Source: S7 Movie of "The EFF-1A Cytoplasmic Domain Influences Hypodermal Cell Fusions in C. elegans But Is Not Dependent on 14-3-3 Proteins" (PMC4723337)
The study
In C. elegans, EFF-1 is needed for most cell fusions, including those that build the large hypodermal (epidermal) syncytium hyp7. The authors ask whether the cytoplasmic tail of EFF-1A, and the two worm 14-3-3 proteins PAR-5 and FTT-2, matter for EFF-1 localization and for fusion.

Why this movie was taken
It is part of the test of PAR-5. The embryo comes from a par-5(it55) (strong loss-of-function) homozygous mother. The transgene lbp-1p::gfp puts cytoplasmic GFP (shown in grey) in a subset of hypodermal cells; it is used to follow whether cytoplasm passes between neighbouring cells. The strain also carries the junction marker AJM-1::ceCherry, but the caption names only the GFP reporter. Single panel: maximum-intensity projection of spinning-disk confocal sections 1 µm apart through the whole embryo, collected every 2.5 min. The printed clock runs from 0 to 497.5 min; its zero is not defined. Some frames may be repeats; white, yellow and red arrows were added by the authors. Scale bar 10 µm.

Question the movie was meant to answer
How does GFP brightness in individual hypodermal cells and their neighbours behave over time in a par-5 mutant embryo, and does this indicate whether cells fuse?

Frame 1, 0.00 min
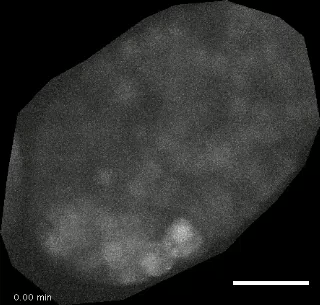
The embryo is making an epidermis whose cells would normally merge. In wild type, hypodermal cells joined by apical junctions use EFF-1, a fusogen needed on both partner membranes, to open and widen pores until their cytoplasms become one, building syncytia such as hyp7. EFF-1 must be kept in check, since much of it sits in internal compartments and reaches the contact only transiently. The movie asks whether losing the 14-3-3 protein PAR-5 alters that control. Maternal PAR-5 also polarizes the zygote, so this embryo probably has misallocated fates and a disordered body plan, and I cannot assign its cells to named lineages.

The lbp-1 promoter appears to be active, weakly, in a cluster of cells along one flank. One cell there is clearly brightest, a few neighbours are dimmer, and the rest of the embryo is near background. The rounded peaks, about 3 µm wide within fainter halos, may be nuclei, which free GFP can enter. These brightness differences suggest that at least some cytoplasms are still separate, though unequal expression and overlap in the projection blur cell borders. Fusion should make a bright cell dim as its neighbour brightens; slow brightening alone would fit continued synthesis.

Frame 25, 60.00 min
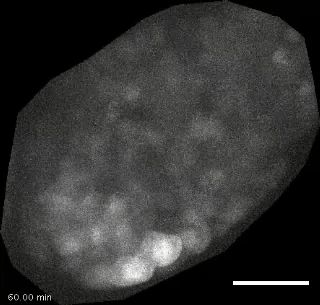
Two hypodermal cells on the flank are accumulating GFP, most simply because the lbp-1 promoter stays active and the protein is stable. The brighter cell was already distinct by 20 min. Its neighbour rose more gradually and nearly matches it by 60 min. Neither dims as the other brightens, so cytoplasm moving from one to the other does not explain the rise. Each now has a bright core inside a dimmer body, which supports the earlier guess that free GFP enters nuclei.

The brighter cell also changes shape, from rounded to pointed to elongated, and both shift a few micrometres along the flank, through cell movement, embryo turning or both. By 60 min they abut. A dimmer cell on the far side of the brighter one remains distinct, suggesting that no wide pore joins them. The two bright cells are now a weaker test: with similar GFP levels, exchange would barely show, and a small pore could be missed.

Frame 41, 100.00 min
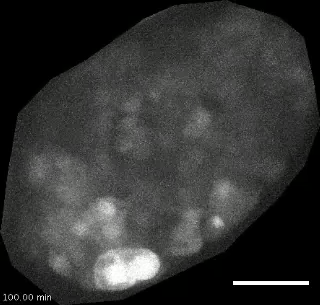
The two GFP-rich hypodermal cells have drawn together into what looks like one body with two nuclei. This is the first hint of possible fusion, but not proof. Until about 80 min a notch and a dimmer seam separated them. From about 87 min the notch fills, and by 100 min one smooth outline surrounds two nearly touching cores, probably nuclei. EFF-1 pores widening across the contact could produce this, but so could tight adhesion or one cell sliding over the other in the projection. GFP cannot decide: both cells were already similarly bright and both brighten further, as continued synthesis predicts, and their cores now look close to saturation.

The dimmer cell beyond them never fills with GFP, and a dark gap now separates it from the pair. It has therefore lost apparent contact, and its later dimness says little about fusion. The inner cluster keeps distinct, unequal peaks, one of them brightening, so these cells show no clear sign of sharing the pair's cytoplasm.

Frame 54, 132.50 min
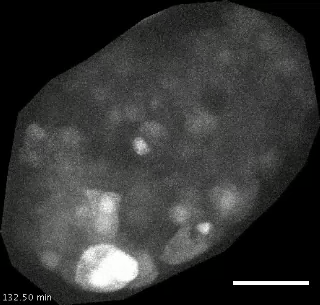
The two GFP-rich hypodermal cells pack into a more compact mass, but their contents do not even out, which weakens my earlier hint of fusion. From about 115 min a sharp-edged, nearly saturated round body lies against a dimmer one. This could be two unmixed cells overlapping or bright nuclei in shared cytoplasm, and by 132.5 min the saturated regions merge in the projection, so the pair remains undecided.

A better test appears from about 110–115 min, as a dim cell emerges beside the pair. It stays much dimmer across a sharp boundary for some 20 min, arguing against a wide pore if the two truly touch.

The inner cluster gains angular, well-defined edges around a bright core, and the dim flank cell spreads into a tapered shape. Both suggest continuing epidermal shape change despite the disordered body plan.

A compact bright body, about 2 µm wide, appears deeper in the embryo between 115 and 122.5 min. It resembles the one by the flank cell; both may be dying cells or fragments, but nothing here identifies them.

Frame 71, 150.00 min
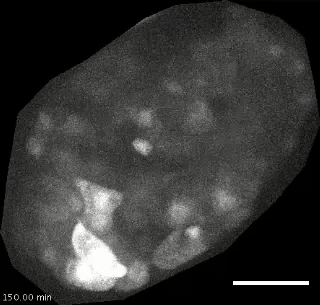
The GFP-rich hypodermal pair is remodelling from a compact mass into angular, overlapping cells, without visibly emptying into its neighbours. By 140 min a corner projects inward, and by 150 min one body ends in a sharp point while a rounder, dimmer body shows beside its base. This again looks more like two cells sliding or pulling over each other than one smooth syncytium, but saturation hides any exchange between them. The inner cluster also draws out corners with concave sides, probably because junction-anchored actomyosin pulls on its edges.

The pair's dim neighbour stays far below it across a sharp boundary, now for roughly 35–40 min. If they truly touch, that extends the evidence against a wide pore. The inner cluster also stays dimmer, although the pointed tip now reaches close to its base.

The authors' arrow at 147.5 min marks the dim flank cell, which keeps its low GFP. The compact bright body moves with it, so the two are probably attached or one lies within the other.

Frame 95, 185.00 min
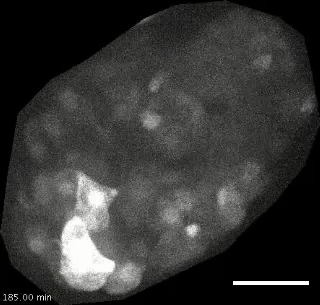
The dim flank cell loses most of its cytoplasmic GFP in a single step, the best sign of fusion so far. Its sharply bounded body is still filled at 167.5 min. By 170 min, when the authors' arrow marks it, its territory has lost about a quarter of its signal, background included, and it then stays level as a faint haze to 185 min. A drop completed within 2.5 min, while other cells hold or gain GFP, argues against bleaching or stopped synthesis. Most simply, EFF-1 pores opened and GFP diluted into one or more unlabelled neighbours. No bounded adjacent cell brightens with it, so the recipient is unidentified, and rupture or death could also empty the cell. If this is fusion, maternal PAR-5 is not strictly required for it.

The compact body keeps its GFP, so it is probably a separate membrane-bound compartment.

The GFP-rich pair's tip now overlaps the inner cluster's base, yet the cluster stays dimmer with a clear edge. Overlap without equalization suggests no wide pore there, if the membranes truly touch.

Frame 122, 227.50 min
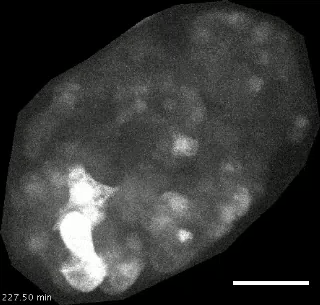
The GFP-rich pair keeps separate compartments while it remodels, which further weakens the early hint that these two cells fused. The saturated body lengthens into a curved column, and by 227.5 min a dimmer, angular body lies against its base across a sharp border. An open pore should have evened these levels, although differences in thickness could mimic a border in the projection.

The inner cluster brightens gradually, most in its core and in the lobe beside the pair, and draws one corner into a thin point. Continued lbp-1-driven synthesis fits this slow rise best. Slow leakage from the pair cannot be excluded, because saturation would hide its loss.

The authors' arrow at 212.5 min marks the pair's dim neighbour. It becomes more angular, and faint haze appears beside it, but it still holds its GFP 15 min later. I therefore see no rapid emptying like the flank cell's. A GFP-positive cell or fragment in mid-embryo brightens and shifts about 5 µm, so rearrangement continues.

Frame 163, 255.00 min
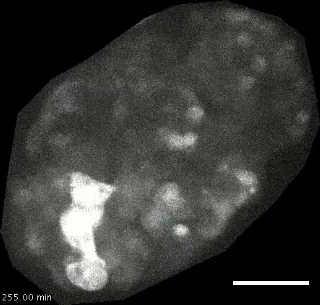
The pair's dim neighbour now loses its cytoplasmic GFP, the second probable fusion. It is still a sharply bounded, filled body at 227.5 min, has visibly dimmed by 230 min and is down to broad haze by about 235 min, soon after the authors' arrow marks it at 232.5 min. This takes about 5 min, slower than the flank cell's single step. My previous note, which saw no rapid emptying, ended just before this. Dilution through widening EFF-1 pores into unlabelled neighbours best fits the speed and haze, although lysis remains possible. The saturated pair could hide some uptake, so the recipient is unknown. The haze then dims again as a whole between 242.5 and 245 min, perhaps a further opening.

The authors' arrows at 245 and 252.5 min mark the faint territory left when the flank cell emptied. It has held its level since 170 min, then loses roughly another sixth of its signal, background included, between 250 and 252.5 min, evenly across its whole area. This fits an already fused cytoplasm opening into still more tissue, so these syncytia probably grow in steps.

The inner cluster keeps brightening towards saturation, probably by synthesis, since its rise began earlier. A dimmer seam still divides it from the pair. The pair's lower body rounds up below a narrowing neck and stays dimmer than the upper body, again arguing against free mixing.

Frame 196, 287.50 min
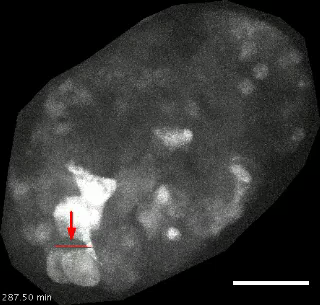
The pair's lower cell now fuses, most probably, with a dim, previously unfilled neighbour, and here both donor and recipient can be seen. The lower cell, marked by the authors' arrow at 265 min, stays bright until 280 min, when the adjoining cell first begins to fill. By 282.5 min the lower cell has lost about a fifth of its signal and the adjoining cell, marked by the next arrow, has gained nearly half. By 287.5 min the recipient is still dimmer than the donor's thick centre but close to its edges, as expected if EFF-1 pores widened and free GFP spread between them; differences in thickness or incomplete mixing could explain the rest. Lysis would not fill one bounded neighbour. A faint inner contour may be a nucleus, overlap or remaining membrane. Maternal PAR-5 therefore looks dispensable for at least this fusion.

The upper cell stays saturated as its neck thins to a strand over the fused cells. Had it shared their cytoplasm, it should have drained too, so the pair probably never fused. The inner cluster also stays bright, extends its corner into a thin process and slides over the upper cell, hiding their seam.

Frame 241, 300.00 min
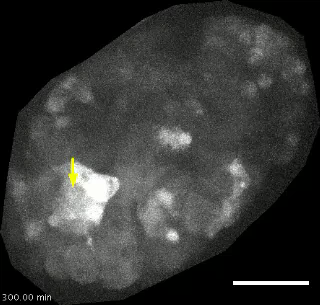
The epidermis keeps adding cells to shared cytoplasm, now in two steps. First, the fused lower cells dim only slightly until 292.5 min, then empty together within one 2.5 min interval, reaching a faint, even glow by 295 min. At the same moment the adjoining tissue, including the territory of the pair's earlier-emptied neighbour, brightens by about a tenth, while tissue on the opposite side of the embryo does not change. The fused cells' cytoplasm therefore probably opened through EFF-1 pores into that larger, already dilute syncytium, although a shift in depth could contribute to so small a rise.

Then the pair's upper cell drains. It is still saturated at 295 min, visibly dimmer at 297.5 min (arrow), and dimmer again by 300 min, while GFP fills the notch between it and the inner cluster's process. EFF-1 pores opening into an unlabelled cell there would explain both, although spreading or leakage from a damaged cell could contribute. The lower cells had emptied while this cell stayed full, so the two probably emptied through separate fusions.

The upper cell's thin strand shrinks to a spot by 300 min, through drainage, retraction or breakage. The inner cluster, including a bright base, stays saturated, so it shows no detectable share in this loss.

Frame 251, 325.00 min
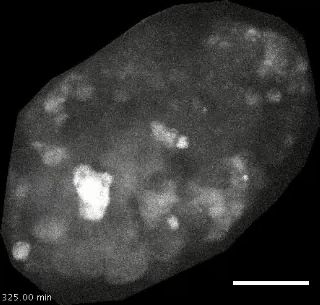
The pair's upper cell finishes emptying, while the inner cluster keeps its GFP. The broad glow beside the cluster fades between 300 and 312.5 min, leaving only dim patches. This supports continued dilution through EFF-1 pores into a larger shared cytoplasm, although loss from a damaged cell would also dim it. The cluster stays saturated, so any loss could be hidden, but its sharp edge argues against a wide pore into that cytoplasm. Its two lobes compact, and their seam, still visible at 320 min, disappears by 325 min; overlap and saturation could produce this without fusion.

A dim, spindle-shaped cell or fragment extends from the cluster's corner by 312.5 min, then rounds up and separates. On the far flank, a narrow GFP-positive strand gives way to a broader, dimmer patch. That could be another fusion, or simply spreading. The mid-embryo body resolves into two parts, and a smooth sphere near the embryo's edge becomes distinct; both could be dying fragments.

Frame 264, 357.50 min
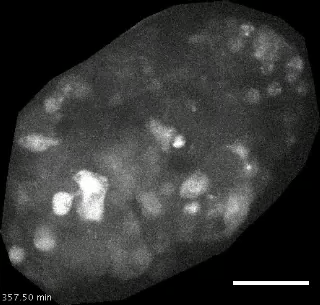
The inner cluster sheds or separates a GFP-filled body instead of draining as the fused cells did. A bulge forms on its side facing the nearest embryo edge by 335 min and persists, changing shape, until 347.5 min. By 352.5 min it is a sharp-edged sphere about 3 µm wide, and at 357.5 min a thin strand still seems to link it to the cluster. GFP stays concentrated and no haze spreads, so this is not fusion with an unlabelled cell. The sphere could be a cell rounding up and detaching, a large bleb or a dying cell; a division is less supported, as I see no nuclei separating.

With the sphere gone, the cluster's lower lobe is again dimmer than the upper, so the seam's loss at 325 min was probably overlap, not fusion.

The dim cell that left the cluster's corner re-elongates into a brighter spindle, suggesting a living cell rather than a fragment. The broad far-flank patch resolves into distinct bodies, which weakens my suggestion of fusion there.

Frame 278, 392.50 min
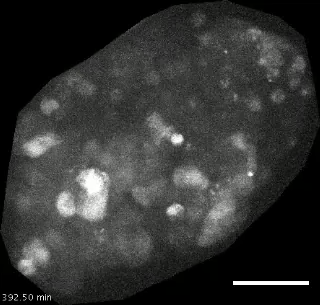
The remaining GFP-rich cells keep their cytoplasm to themselves: I see no rapid emptying like the earlier probable fusions. The inner cluster's upper lobe holds a saturated core above a dimmer lower lobe throughout these 35 min. Two cells without a wide pore would explain this, but so would a nucleus or greater thickness within one cell.

The body beside the cluster loses its visible strand by 362.5 min and stays within about 1 µm of where it formed. It rounds up by 375–380 min, then elongates and touches the lower lobe by 392.5 min. These shape changes suggest an actomyosin-driven living cell or a detached, contractile fragment, and make an inert corpse less likely. It looks somewhat dimmer at the end, but no neighbour fills, so reorientation is as plausible as leakage.

On the far flank, GFP-positive cells stretch into a longer band joined to a curved strand, probably by spreading; without clear donor loss, I cannot call this fusion. Two bodies near the embryo's edge come together but remain distinct, showing that contact alone does not mix their contents.

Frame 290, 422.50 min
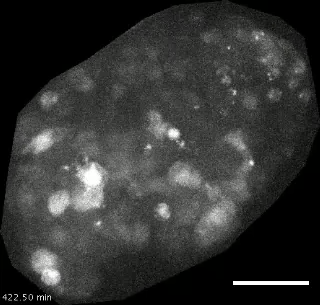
The inner cluster slowly loses GFP signal, without the rapid emptying seen in the probable fusions. The lower lobe dims by about a quarter over 30 min as it changes from upright to broad and angular, while the saturated area of the upper core shrinks by about a third. Background tissue nearby keeps its level, so general bleaching is a poor explanation; thinning, movement deeper or slow leakage fit better. No adjoining cell fills with GFP. The unequal lobes still favour separate compartments, although the parallel decline leaves a slow shared loss possible.

The body beside the cluster also dims as it rounds and broadens, and its border stays sharp, so spreading of its contents is a simpler reading than fusion. It still touches or nearly touches the lower lobe without equalizing.

Small GFP-positive specks appear around the upper lobe from about 407 min, and others near the mid-embryo compact body; they may be shed fragments, process tips or vesicles. Separate puncta multiply at the embryo's far pole. These could be gut granules, which are autofluorescent and intestine-specific in C. elegans (PMC6268011), rather than reporter GFP; nothing here identifies them. The two bodies near the embryo's edge stay distinct and bright, so their contact still shows no wide pore.

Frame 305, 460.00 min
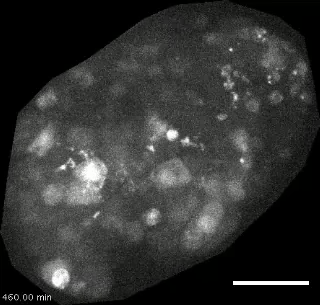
The body beside the inner cluster loses GFP signal abruptly, but not as cleanly as the earlier probable fusions. It stays bright until 440 min, is clearly dimmer at 442.5 min, partly recovers by about 450 min and dims again by 455 min. A pore would not refill it, so turning, reshaping or movement in depth fits better than EFF-1-mediated fusion, and no neighbour fills. I would not count it as a fusion.

The lower lobe puts out a bright bulge by 430 min that is gone by 440 min, probably a short-lived bleb. The upper core is still bright within a broader, rounded halo, but its saturated area shrinks severalfold. Background tissue also darkens, so bleaching or movement deeper probably contributes as well as any slow loss of GFP. The specks beside the core lengthen into a branched, beaded tangle, and another beaded chain grows near the mid-embryo compact body. These may be fine processes or fragmenting membrane; like the puncta still accumulating at the far pole, they may instead be autofluorescent granules.

Near the embryo's edge, the smaller body comes to overlap the larger, dimmer one yet keeps a sharp rim. Engulfment is possible, but their contents remain separate.

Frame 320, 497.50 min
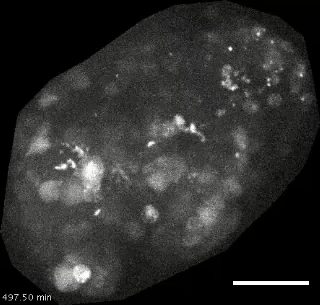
The GFP-rich cells end the movie still unequal, with no further rapid emptying like the earlier probable fusions. The inner cluster's upper core stays the brightest part but gradually leaves saturation as its halo narrows, and by 497.5 min it forms a column reaching down beside the dimmer, rounded lower lobe. No neighbour fills and background tissue keeps darkening, so retraction, depth or bleaching explain this better than fusion. The body beside the cluster regains a clear edge and some brightness over its surroundings, so its earlier fading was probably movement in depth or reshaping, not lasting GFP loss.

Near the embryo's edge, the small body moves round from one side of the larger one to another and stands beside it again, still sharp-rimmed; this weakens my engulfment suggestion. The mid-embryo compact body dims and turns irregular from about 480 min, and the beaded chains coarsen, perhaps through membrane breakdown. Far-pole puncta keep brightening, as maturing gut granules would, though their identity stays a guess.

Overall, the draining cells, especially the donor–recipient pair near 282 min, suggest that fusion can proceed with maternal PAR-5 strongly reduced. The persistently bright cells may lack fusion fate or suitable partners in this disordered embryo, but a partial fusion defect cannot be excluded.

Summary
Hypodermal cells normally build syncytia when EFF-1 on both partner membranes opens and widens pores. Cytoplasmic GFP should then fall in the donor and rise in the recipient. In this disordered par-5 embryo, cells first accumulate GFP and change shape (0–150 min), as continuing lbp-1 promoter activity and contractile junctions would explain. A run of abrupt losses follows. The dim flank cell empties in one step between 167.5 and 170 min, and the GFP-rich pair's dim neighbour over about 5 min from 227.5 min. The flank cell's faint territory dims again at 250–252.5 min. The pair's lower cell stays bright to 280 min, then dims as an adjoining cell fills by 282.5 min. Both empty together between 292.5 and 295 min, while adjoining flank tissue brightens slightly. The pair's upper cell drains at 295–312.5 min. The inner cluster behaves differently: it separates a GFP-filled body (335–357.5 min), never empties abruptly and only slowly leaves saturation. After 325 min I see no clear new fusion; slow dimming, shape change and granule- or fragment-like bodies dominate.

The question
Partly to clearly: several cells lose GFP within about 2.5–15 min after long stable periods. The 280–287.5 min frames are strongest, because a bounded neighbour fills as the donor dims, which indicates cytoplasmic mixing and most probably fusion. The shared emptying at 295 min supports this, since tissue beside it brightens while the opposite side does not. The losses at 170, 227.5–235, 252.5 and 295–312.5 min fit too, but without a clearly bounded recipient, lysis remains possible. In the same study's ftt-2 embryo, a bright hypodermal cell and its neighbour share cytoplasm within about 5 min, so these speeds are not unusual. There and in wild type the recipients stay sharply outlined, as only one does here. Strong loss of maternal PAR-5 therefore does not abolish fusion. The movie cannot show normal frequency, timing or partner choice: it is one embryo, cell identities are unknown, the control movie uses another reporter, and saturation hides small exchanges. It also does not show EFF-1 itself, and FTT-2 could compensate.

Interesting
1. The inner cluster remains brighter than its surroundings to 497.5 min while cells nearby empty. It may lack fusion fate, EFF-1 or a competent partner. The persistence is clear, the cause unknown. Lineage tracing with tagged EFF-1 and AJM-1, plus forced EFF-1 expression, would test this.

2. Emptied territories lose GFP again as whole units: the flank cell's at 252.5 min, and the fused lower cells at 295 min, while the upper cell empties only afterwards. Fusion may proceed stepwise, with each contact becoming competent separately. I am moderately confident. A membrane marker and photoactivation of GFP in one cell would show each opening and its recipient.

3. The compact body keeps its GFP when the flank cell empties. Late in the movie, beaded chains appear near the inner cluster and in mid-embryo, and puncta multiply at the far pole. These could be engulfed corpses, shed membrane or, especially at the pole, autofluorescent gut granules. The structures are clear, their identity a guess. Phosphatidylserine and phagosome markers with ced-3 or ced-1 mutants, and an embryo without the GFP transgene or with glo-1 lost, would distinguish them.

